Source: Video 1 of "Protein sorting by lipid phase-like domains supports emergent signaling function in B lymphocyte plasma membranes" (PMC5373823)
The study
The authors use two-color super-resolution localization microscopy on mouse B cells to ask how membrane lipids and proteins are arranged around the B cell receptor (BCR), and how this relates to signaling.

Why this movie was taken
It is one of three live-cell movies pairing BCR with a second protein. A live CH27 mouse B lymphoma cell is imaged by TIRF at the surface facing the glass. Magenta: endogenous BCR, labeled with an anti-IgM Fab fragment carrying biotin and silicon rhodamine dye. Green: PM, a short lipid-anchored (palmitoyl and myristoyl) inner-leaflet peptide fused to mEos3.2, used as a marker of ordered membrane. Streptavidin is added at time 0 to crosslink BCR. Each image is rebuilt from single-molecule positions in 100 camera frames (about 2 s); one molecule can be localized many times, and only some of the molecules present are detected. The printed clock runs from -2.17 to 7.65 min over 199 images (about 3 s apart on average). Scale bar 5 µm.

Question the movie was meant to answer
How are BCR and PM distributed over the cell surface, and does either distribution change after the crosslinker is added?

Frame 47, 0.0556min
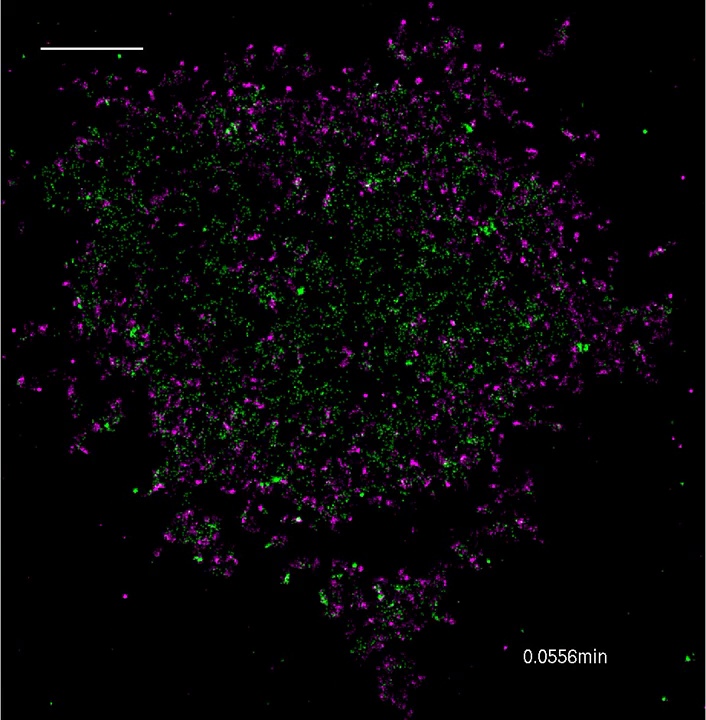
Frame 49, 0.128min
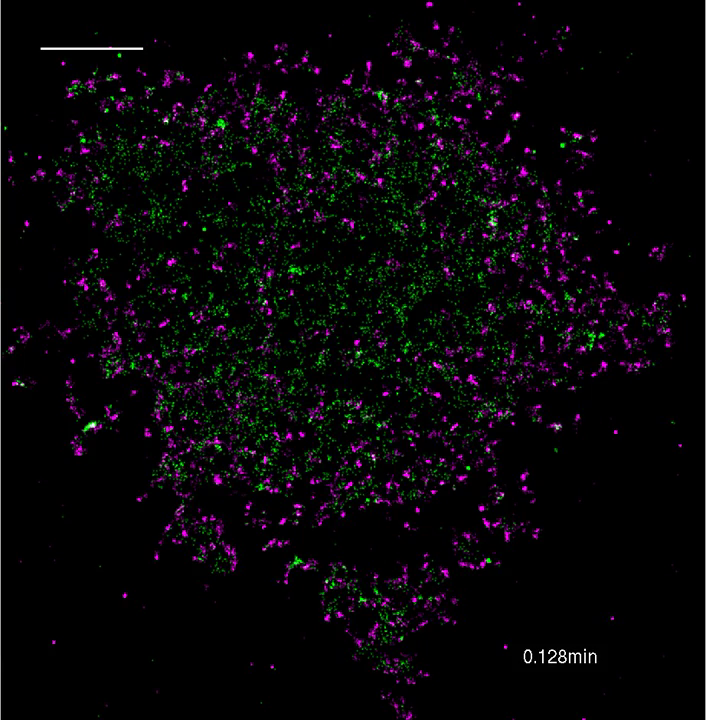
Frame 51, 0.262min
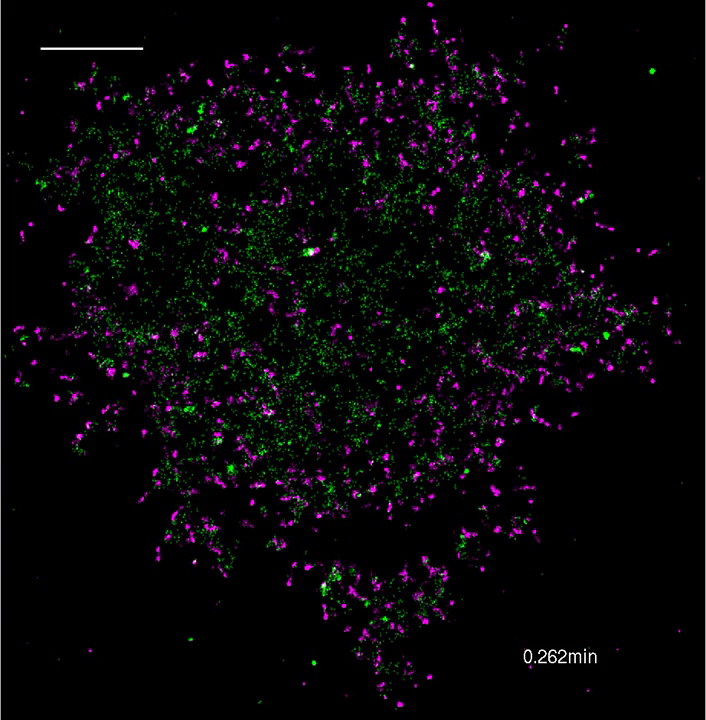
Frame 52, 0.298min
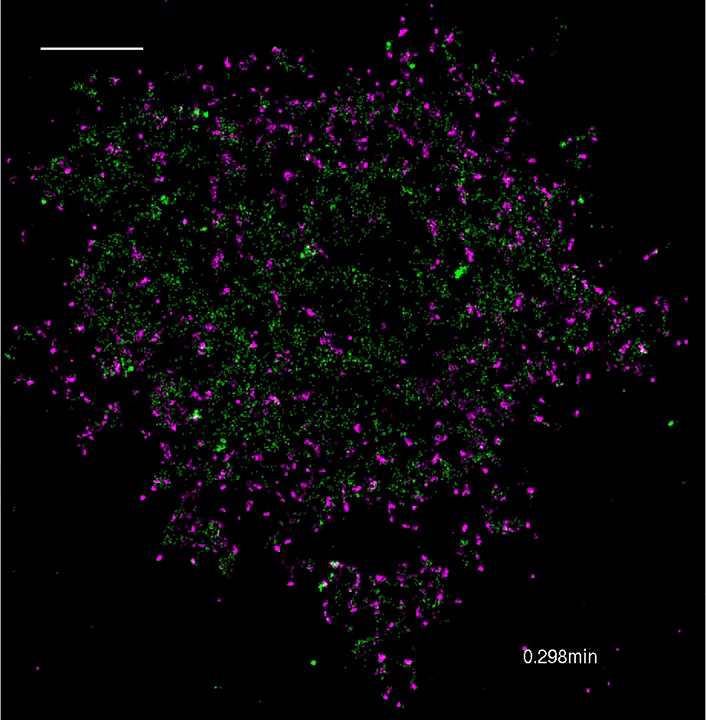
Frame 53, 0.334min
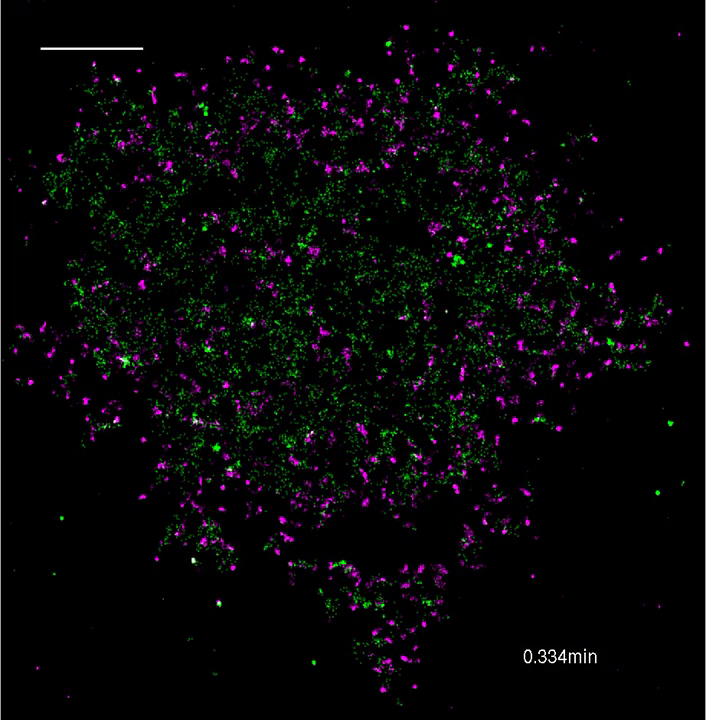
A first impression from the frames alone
The fast BCR brightening reaches the centre within about 10 s, but arrest reaches the centre only after minutes. Seen: BCR brightens in interior, margin and outlying contacts together by frames 49-51. Site-holding rises first at the margin (about 0.5 min) and last at the centre (about 2-3.5 min). Inference: the two responses put different limits on access. If brightening needs streptavidin on the Fab, then streptavidin was already under the centre within seconds. The delay would then reflect slow bridging where receptors are sparse, or a cellular arrest step, not slow entry into the cleft. If brightening comes only from small solutes in the added buffer changing dye blinking, the penetration explanation survives. The earlier notes reported both events but did not use one to test the other.

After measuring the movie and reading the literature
Receptors brighten everywhere but stop edge first
In three of three filmed B cells, labelled receptors stop moving at the cell edge first and under the cell centre only minutes later, and in the main cell every zone had brightened together within about 10 seconds; specks stuck to bare glass brightened too, so the brightening does not show when the crosslinker reached the centre.

What cannot be settled here comes first: no file has buffer alone, monovalent streptavidin or labelled streptavidin, so neither the cause of the brightening nor that of the delayed arrest has been tested.

What is seen. In three of three cells the receptors stop moving from the margin inwards. Half-rise of position-holding comes at about 0.5-0.8 min at the margin, 1.6-3.2 min at 4-6 um depth and 2.4-5.6 min beyond 6 um. In the main movie every zone brightens within one 2.2 s image: at frame 49 signal per blob is 1.57-1.82 times baseline from edge to centre, with no order in onset. In the inner zones emitters give about twice the light while their clouds become less compact, so they are still moving. The dissociation is therefore real in that cell. It is smaller in Video 2, and Video 3, whose recording stops for the addition, does not show a clear brightening.

Can brightening time the arrival of streptavidin? Not safely. Spots stuck to bare glass brighten in the same window, 1019 to 1626 units, and 1020 to 1479 far from the cell; Video 2 agrees near the cell and only marginally far from it. The rise is also transient, unlike biotin binding, and live cells sit in an oxygen-scavenging thiol buffer. A field-wide dye or optical change fits. But glass-stuck Fab also carries biotin, on-cell spots gain more than glass spots, and green hardly changes in the main movie. In Video 2 brightening precedes printed zero, yet so does the first margin slowing; the printed zero is probably late there, and I do not use it as evidence.

So slow entry is not excluded. At matched visible density arrest lags with depth in Video 2, but in the main movie zones from 1 to 4 um hardly differ. A front estimate gives tens to hundreds of seconds at the centre for 50-200 binding sites per square micrometre, but only 3-23 s for 10; its inputs are assumed. Sparse bridging, an inward cellular step and sampling bias remain; the authors note that switched-on receptors keep arriving from the dorsal face, so central dots may be mobile newcomers.

The paper plots neither brightness nor mobility by time and depth in the passages and figures opened. The nearest paper, PMC4467025, reports cell-wide slowing after streptavidin. What is left as new is the depth order, in three cells. The reader's observation stands; its conditional reasoning is sound, but the brightening does not decide between its branches.

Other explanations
BRIGHTENING. A. Streptavidin on each Fab, already under the centre in seconds, about 30%. For: free diffusion over 6 um 0.2-0.9 s and unhindered binding about 12 s match the delay; on-cell gain exceeds glass; in Video 2 brightening and early margin arrest appear in the same burst. Against: glass spots, reversal. B. Focus or other optical shift, about 15%: fits Video 2 jitter and green loss; main movie shows no such loss. 
ARREST. C. Slow bridging where receptors are sparse, about 15%. For: denser halves of a zone often arrest earlier (2-4 um, frames 66-70: main 0.56 v 0.28, Video 2 0.61 v 0.33), though they are also shallower; main matched-density zones 1-2, 2-3, 3-4 um are about equal then (0.51, 0.53, 0.51). Against: Video 2 at matched density, frames 56-60: 0.61, 0.49, 0.32, 0.28, 0.18 with depth; not monotonic in every bin (3-4 um exceeds 2-3 um at frames 61-65, 0.49 v 0.35). D. Inward cellular arrest step, about 20%: untested. E. Sampling bias, about 20%: fresh switched-on receptors enter from the dorsal face and central ones are kept dark or bleached, so central dots may be mobile newcomers; needs trajectories or unlabelled-fraction control, not possible here. F. Drift or gap-pair artefact: rejected for the main movie; cannot be fully excluded in Video 3, whose green registration wandered up to about 15 px over minutes, though within-burst shifts were small in the frames checked.

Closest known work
Nearest: PMC4467025 (opened by passages): same group, CH27, biotin-Fab BCR plus streptavidin; reports a marked fall in BCR diffusion soon after antigen. Same: crosslink-driven slowing in time. Left as new: its dependence on depth under the cell, and the brightening/arrest split; neither is in the passages read. PMC4799371 (opened by passages): antibody is held at synapse edges, streptavidin enters synapses, its tissue labelling falls with depth; same idea of restricted access, other geometry. PMC5595841 (abstract only): BCR tracking, Qdot versus direct label.

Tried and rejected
Checks returned nothing; replaced by checks. Cloud rms radius unstable at the margin, not used. Gap-spanning pairs dropped. Video 2 persistence in frames 46-50 unusable (jitter). The pre-zero argument from Video 2 was withdrawn after a check. Against a simple global flash: main glass spots stay raised (1456) at >25 px in frames 61-70 but return (1127) at >50 px. Video 3 glass spots too few. The 4-6 um density-matched zone in the main movie (3 um2) is too small. Searches on access under cells, FceRI arrest and buffer photoswitching found nothing closer.

